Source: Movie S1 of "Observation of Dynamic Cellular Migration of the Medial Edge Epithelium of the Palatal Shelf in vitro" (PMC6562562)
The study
The authors culture single mouse palatal shelves, the paired processes that normally meet in the midline to form the secondary palate, without the opposing shelf. They film the epithelium covering the medial edge, the surface that would normally face the other shelf, and also test a ROCK inhibitor in other explants.

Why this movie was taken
It is the basic live recording of the medial edge of an unpaired explant, with no inhibitor mentioned in its caption. Shelves were dissected from K14-GFP transgenic embryos at E14.0 and cultured in BGJb medium with low-melting agarose. GFP (green) is driven by the Keratin 14 promoter and labels epithelial cells; the underlying mesenchyme is not labelled. Single panel, widefield fluorescence microscope (Keyence BZ-X700), Z-stacks; probably the ×10 objective with 8 µm steps, though this is not stated for this movie. One image every 10 min for 20 h; the printed clock runs from 0:00 to 20:00 (h:min). Scale bar 100 µm. Anatomical directions are not marked in the frames.

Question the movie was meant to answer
What do the labelled epithelial cells at the medial edge do over time when the shelf is cultured alone, and does this differ between places?

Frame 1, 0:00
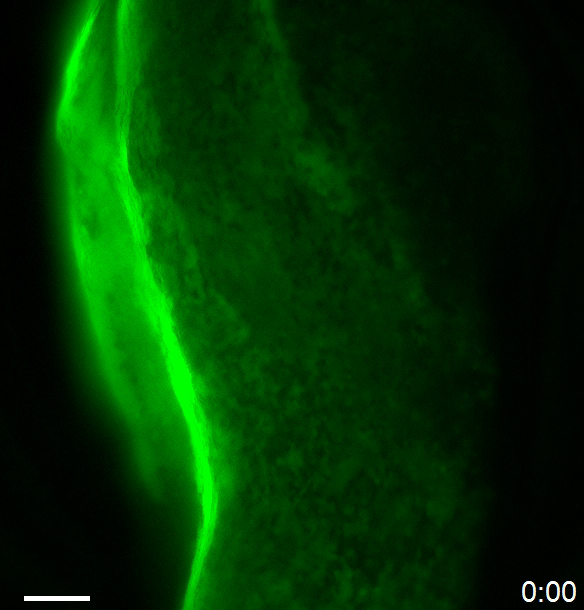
The palatal shelf starts culture fully covered by epithelium, with no gap or large cell cluster. A shelf is a core of mesenchyme, largely from neural crest, covered by thin epithelium: K14-expressing basal cells on a basement membrane, beneath flattened periderm. In the embryo, opposing shelves meet, their medial edge cells adhere into a midline seam, and the seam is then removed so the mesenchyme becomes confluent. Cell death, migration and extrusion have all been proposed; epithelial convergence and extrusion need ROCK-driven actomyosin contractility (PMC4388528). Culturing one shelf alone asks which behaviours the edge cells carry out without contact.

The medial edge epithelium is most likely the broad, dim, finely mottled strip, since the explant is mounted to show that surface face-on and a thin sheet seen face-on gives little K14-GFP signal per area. The bright band along one side is probably the neighbouring oral or nasal face, brighter because it turns edge-on and its cells stack through the focal depth; the still dimmer surface beyond the strip is probably the other face sloping away. With no directions marked, I call the strip's two ends upper and lower. A faint haze beside the band's lower bend shows no cell outlines and cannot be read as cells entering mesenchyme.

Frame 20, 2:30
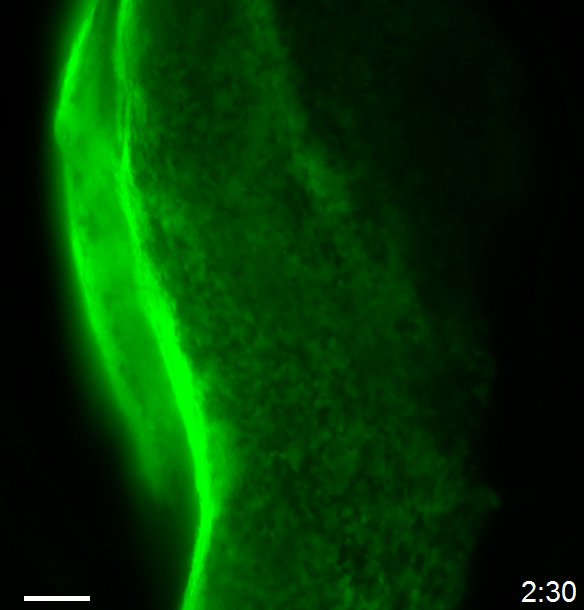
The medial edge epithelium stays continuous for the first two and a half hours, but it does not stay still. In the first 80 minutes the middle of the strip slides 20–30 µm toward the upper end, at about 15–20 µm/h, while the bright neighbouring band and the far face hardly move and the lower end stays put or shifts slightly the other way. The sliding then nearly stops. So the surface deforms along its length rather than drifting as a whole explant. Its early burst and quick decay fit a freshly dissected shelf relaxing or settling in the agarose; a coordinated sliding of the epithelium is also possible, and unlabelled mesenchyme gives no reference to tell whether it moves along beneath.

The mottling of the strip becomes somewhat brighter and grainier, mostly toward the lower end, while the far face keeps its texture, so the change is regional. Epithelial cells there may be starting to round or rearrange. The bright band also gains signal without any shift of its contour, and the haze at its lower bend strengthens a little without resolving into cells. No break, cluster or wholesale retraction is seen, so the covering does not collapse soon after isolation.

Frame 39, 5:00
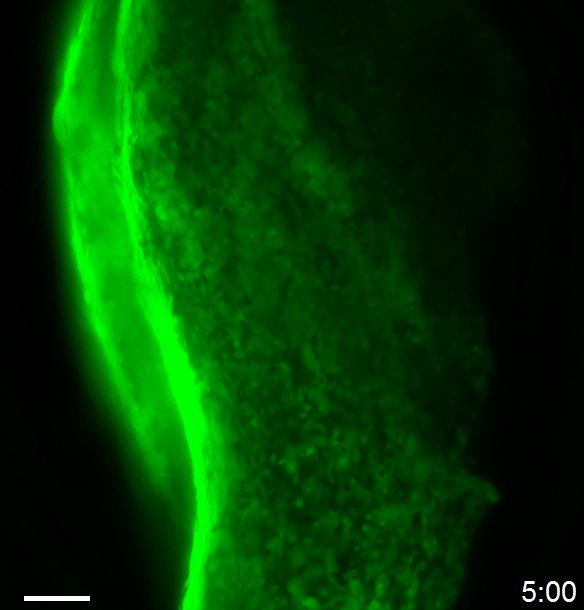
The medial edge epithelium is becoming coarse and patchy, and its cells begin a slow drift toward the lower end. The earlier upward sliding has ended; from about 2:40 the strip moves the other way at roughly 3–6 µm/h, faster near the lower end, while the bright band and far face show no such flow. Slow, sustained, collective movement fits epithelial cells crawling or being pulled together, although relaxation of the tissue beneath could contribute.

Over the lower strip, K14-GFP gathers into bright grains separated by darker spaces, and beside the band's upper half a patchy signal strengthens steadily from about 3:20. The far face shows no comparable coarsening, which argues against a focus change or rising GFP across the whole explant. Cells that shorten, round or crowd would look brighter face-on because more cytoplasm lies over each point, so the sheet is probably losing its flat, even arrangement.

The bright band looks wider, but mainly because it and the adjoining sheet both gain signal near saturation while the contour stays fixed, so thickening of that epithelium is not shown. No gap opens, no cell can be followed into mesenchyme, and no cluster is being extruded.

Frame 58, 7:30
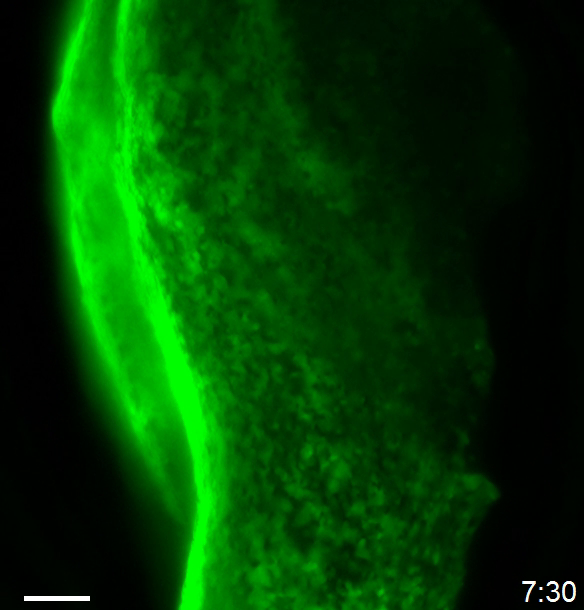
The medial edge epithelium is now streaming along the strip as a group. Cells throughout it move 15–30 µm toward the lower end between about 4:00 and 7:20, at roughly 5–9 µm/h, and several patches in the upper and middle parts also lean toward the bright band. The band and far face move little, so this is movement within the medial strip and not drift of the explant. Neighbouring patches travel together, which points to cells still joined and migrating, or being drawn by contraction further along; the two are not separable from GFP alone.

The regional coarsening that began earlier continues steadily. K14-GFP clumps thicken beside the band's upper half, blurring its margin, and the lower strip's grains merge into larger patches with dark spaces between them. Movement toward these places makes gathering of cells a better explanation than a simple rise in GFP, while the far face remains finely textured. Probably cells shorten and pull on one another as their grip on the matrix weakens.

The sheet is becoming uneven but has no large opening, and no discrete extruding cluster is visible. Whether any clumped cell came from the band cannot be traced.

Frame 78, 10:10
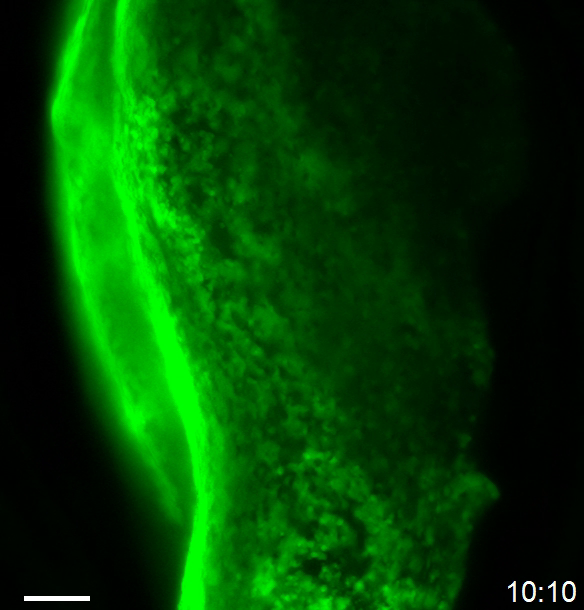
The medial edge epithelium is gathering into cell-scale clumps at two places and thinning between the clumps. At the lower site, cells arriving from the middle of the strip keep moving in at about 6–10 µm/h, while the cells already there have stopped, so the sheet converges on this spot. K14-GFP condenses there into an irregular network with bright dots around widening dim spaces. Beside the bright band's upper half, patches sharpen into bright grains roughly the size of single cells. Small cell-poor spots, about 30–40 µm across, appear next to the upper grains from about 8:50 and within the lower network by 10:10.

Convergence together with brightening beside dimming shows that labelled cells are being redistributed, more than gaining GFP. Probably they contract and cling to one another as their hold on the matrix loosens, leaving thinly covered places. Some bright dots could instead be rounding or dying cells, which GFP alone cannot distinguish.

The clumping is confined to a diagonal strip beside the bright band; the band stays continuous and the far face stays finely textured. No track places any clumped cell within the mesenchyme.

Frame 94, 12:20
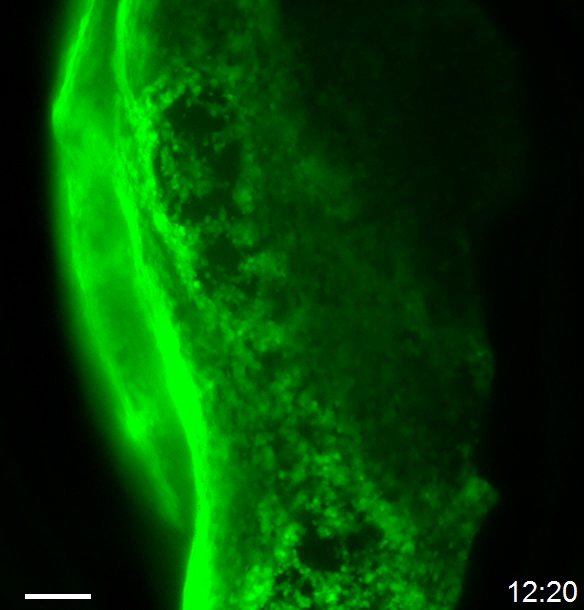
The medial edge epithelium is now breaking up into open gaps, and the cells around them move away from the openings. The cell-poor space beside the bright band's upper half clears gradually from about 10:40 and by 12:20 is roughly 100 by 200 µm, crossed by strands and islets of cells and rimmed by bright grains, with a smaller gap below it. On the lower strip, a gap widens to about 70 µm, most clearly after 11:20. Cells above the upper gap move toward the upper end and those below it toward the lower end; above the lower gap, the earlier inward streaming has reversed to about 10 µm/h away from the hole. Sharp rims and outward movement rule against a focus change.

Probably the cells lose hold on the matrix or on each other and retract, or migrate outward, exposing unlabelled mesenchyme. Death or loss of GFP within the gaps could contribute. In fusing palates, small breaks in the midline seam likewise widen into a network of trails and islands (PMC9188751); here no opposing shelf is needed.

Coarser clumps also form between the two regions. The bright band stays continuous, so the breakup is a property of the medial strip and not of all the shelf's epithelium.

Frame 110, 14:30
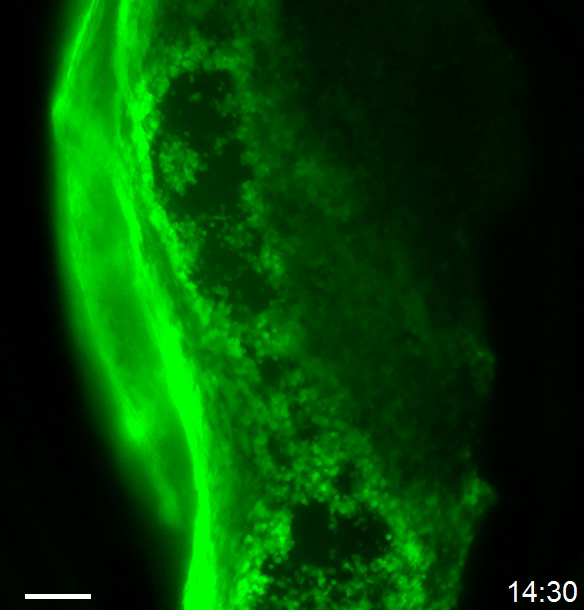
The epithelium is withdrawing from the gaps into dense rims and islands, so the breakup now spreads along a strip rather than staying at isolated holes. At the top of the large gap the rim advances toward the upper end at about 11 µm/h, and the gap widens from about 90 to 120 µm across. The strands crossing it gradually disappear or draw together, and by about 13:50 a compact, grainy island of K14-GFP cells, roughly 60 by 80 µm, sits in otherwise cleared space. The gap below it expands to about 100 µm, leaving a thin bridge of cells between the two. The lower gap widens to about 150 µm, and small new openings appear between the two regions from around 13:50.

Compaction of the island suggests that cells cling to one another more strongly than to the matrix, probably with actomyosin contraction pulling them together. Cell death could remove the scattered remnants, but GFP cannot show it.

The openings line up along the shelf between two covered faces, as expected if one narrow territory, the medial edge, is programmed to lose its covering. The neighbouring bright band remains continuous.

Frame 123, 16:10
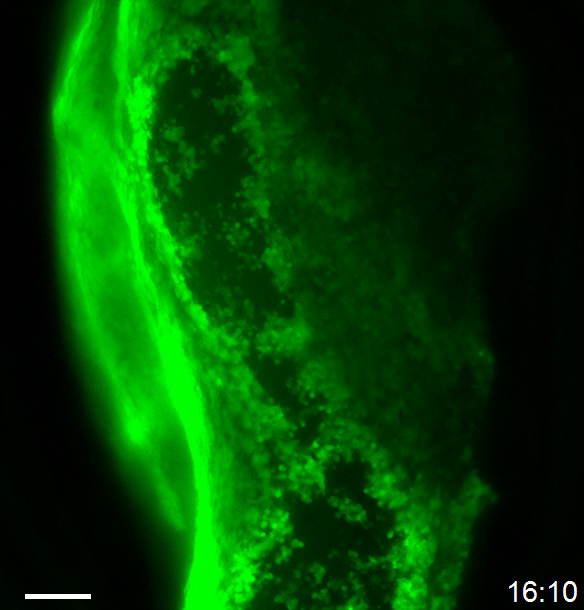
The openings in the medial edge epithelium are now joining into a nearly continuous cleared strip. The bridge between the two upper gaps thins to scattered cells by about 15:40, leaving one space roughly 400 µm long, and its top rim keeps advancing at about 14 µm/h. Below it, the small openings widen and link diagonally toward the lower gap, crossed only by narrow, grainy K14-GFP strands. At the lower gap, the partition from a neighbouring hole breaks, stranding an islet of cells by about 15:40, and the cells lining its lower side thin out, so it reaches about 200 µm across there.

Cells probably keep pulling or crawling toward the rims, so thin bridges lose their attachments first, while thicker rims stay cohesive. Their dense, beaded margins fit retraction and piling up.

The compact upper island loosens and fragments, already clearly by 15:10, and more than half its K14-GFP signal is gone by 16:10 without the remnants joining a rim. The neighbouring band keeps its brightness, so bleaching does not explain the loss. Death, shedding or loss of the reporter are all possible. The breakup stays confined to the strip.

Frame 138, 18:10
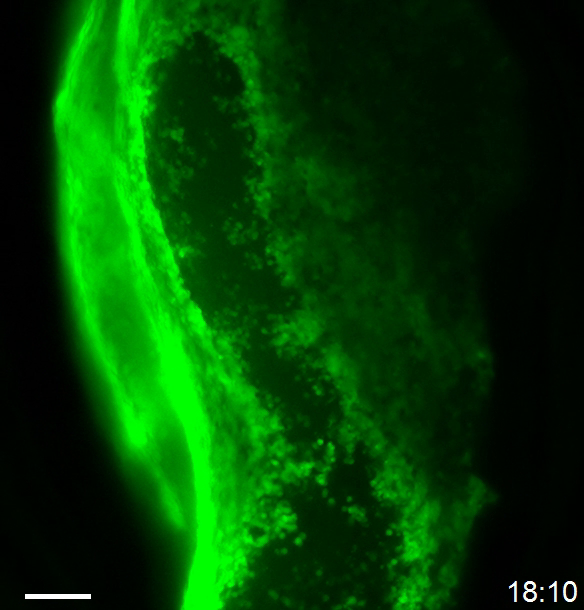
The epithelium is completing its breakup, as the last sizeable bridge across the strip gives way. The middle opening widens steadily from about 50 to 100 µm, mostly because the far rim moves away from the bright band, and the cells between it and the lower gap thin into a narrow strand. By about 17:50 this strand is barely attached to the far rim, and by 18:10 it ends as a projection of bright, rounded K14-GFP cells, with only scattered cells beyond. Receding rims probably pulled the bridge apart at its weakest cell–cell contacts.

In the lower gap, the stranded islet shrinks to a few cells, and the upper fragments become smaller and dimmer. They dwindle largely in place rather than visibly joining a rim, so retraction alone does not explain the clearing. Death, shedding, GFP loss or movement out of focus could remove them.

The upper gap lengthens by about 35 µm at its top, while its side rims part by only 10–15 µm. Clearing there therefore proceeds mainly along the strip, as the sides approach the faces that keep their epithelium. The lower opening continues to widen, and the neighbouring bright band stays intact.

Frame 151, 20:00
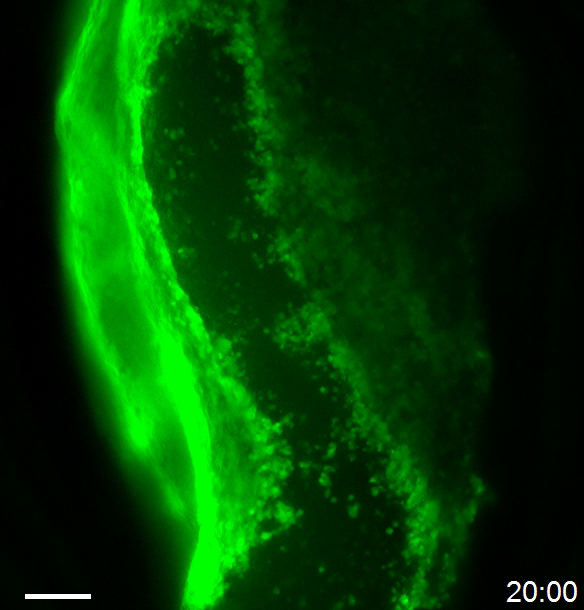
The medial edge epithelium has now been replaced by one K14-GFP-poor opening about 900 µm long that runs out of the field at its lower end. Of the former bridge, only a tether remains between the band-side rim and a short column of stranded cells already cut off from the far rim. It thins to a thread roughly one cell wide by about 19:10, holds until about 19:50, then separates from the rim by 20:00. Both rims are still parting: the middle opening widens to about 130 µm, and near the lower field edge each rim recedes at about 15 µm/h, opening the gap there from about 225 to 275 µm. This fits rims retracting or migrating onto the two neighbouring faces. The stranded cells hardly move, so they are probably anchored locally, or the thread carried little tension.

The top of the upper gap has almost stopped advancing. Most fragments within it dwindle in place to scattered dots, so loss of cells or of GFP probably contributes alongside retraction.

Over 20 h, an unpaired shelf has thus uncovered its medial strip while the adjacent band stayed intact: breakup needs no opposing shelf and is regional. Whether the vanished cells died, were shed or lost their reporter would need death markers.

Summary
The palatal shelf is a mesenchymal core covered by thin epithelium, held together by cell–cell junctions and matrix attachment. Here that covering opens along the medial edge without an opposing shelf. At 0:00 the K14-GFP sheet is continuous. Its middle first slides 20–30 µm toward the upper end and stops by about 1:20, perhaps as the explant settles. From about 2:40 the strip's cells drift collectively toward the lower end, reaching 5–9 µm/h, while their signal coarsens into cell-sized clumps beside the upper part of the bright band and at the lower end. By 10:10 cells converge on the lower clump. Small cell-poor spots appear from about 8:50, and gaps are distinct by 12:20, with surrounding cells now moving away from them. The gaps widen and link by 16:10. The last bridge between the two rims parts by 18:10 and its remaining thread by 20:00, leaving a cleared strip about 900 µm long. Cells collect in dense, beaded, receding rims while isolated fragments dwindle. Migration or contraction with weakened matrix adhesion probably drives this, with death or shedding removing some cells. The bright band, most likely the neighbouring oral or nasal face, stays intact.

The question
The movie largely answers it. Unpaired K14-GFP epithelium moves collectively, clumps, opens and withdraws into rims and islands (7:30, 10:10, 12:20, 16:10, 20:00). This agrees with later work from the same culture system, which describes mesenchymal exposure without contact, triggered by medial edge migration (PMC7566916). Behaviour differs between places: the upper and lower parts of the strip open first (12:20), the middle later (16:10 to 20:00), while the adjacent band and the far face remain covered. Without marked directions I cannot assign these to anterior or posterior palate; taking the strip as medial edge rests on the mounting and on the matching companion movies. Patches can be followed but not single cells, so crawling, passive pulling, extrusion and death are not separated, and entry into mesenchyme is not shown. ROCK's role is untested in this movie. In the companion movies, epithelium in the ROCK-inhibited explant moves at roughly half the speed (about 3 against 7 µm/h), one explant each and not matched for stage of opening.

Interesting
1. The gaps do not heal. In many epithelia, free edges crawl or contract to close a hole; here the rims hold or withdraw through 20:00. These cells may have lost normal closure behaviour, or their basement membrane. Confidence is fairly high for the observation, low for the cause. Wounding oral-side epithelium in the same explant and staining laminin would test it.

2. Stranded islands dwindle largely in place after about 14:30, without visibly joining a rim, while the adjacent band keeps its brightness, so bleaching is unlikely. In fusing palates, islands deep in the tissue shrink by apoptosis while those near a surface can rejoin it (PMC9188751); the same authors caution that unpaired cultures may not reproduce normal seam removal. Confidence is moderate, because focus could contribute. Live caspase reporters and a permanent epithelial lineage label would separate death, shedding and loss of K14 expression.

3. Cells stream toward the lower clump for hours, then reverse and move away once a hole opens there. Local contraction may gather the sheet until it tears and recoils, or outward migration may begin only when contacts loosen. Confidence is fairly high for the reversal, low for the mechanism. Imaging myosin and E-cadherin reporters, with laser cuts before and after clumping, would test tension.

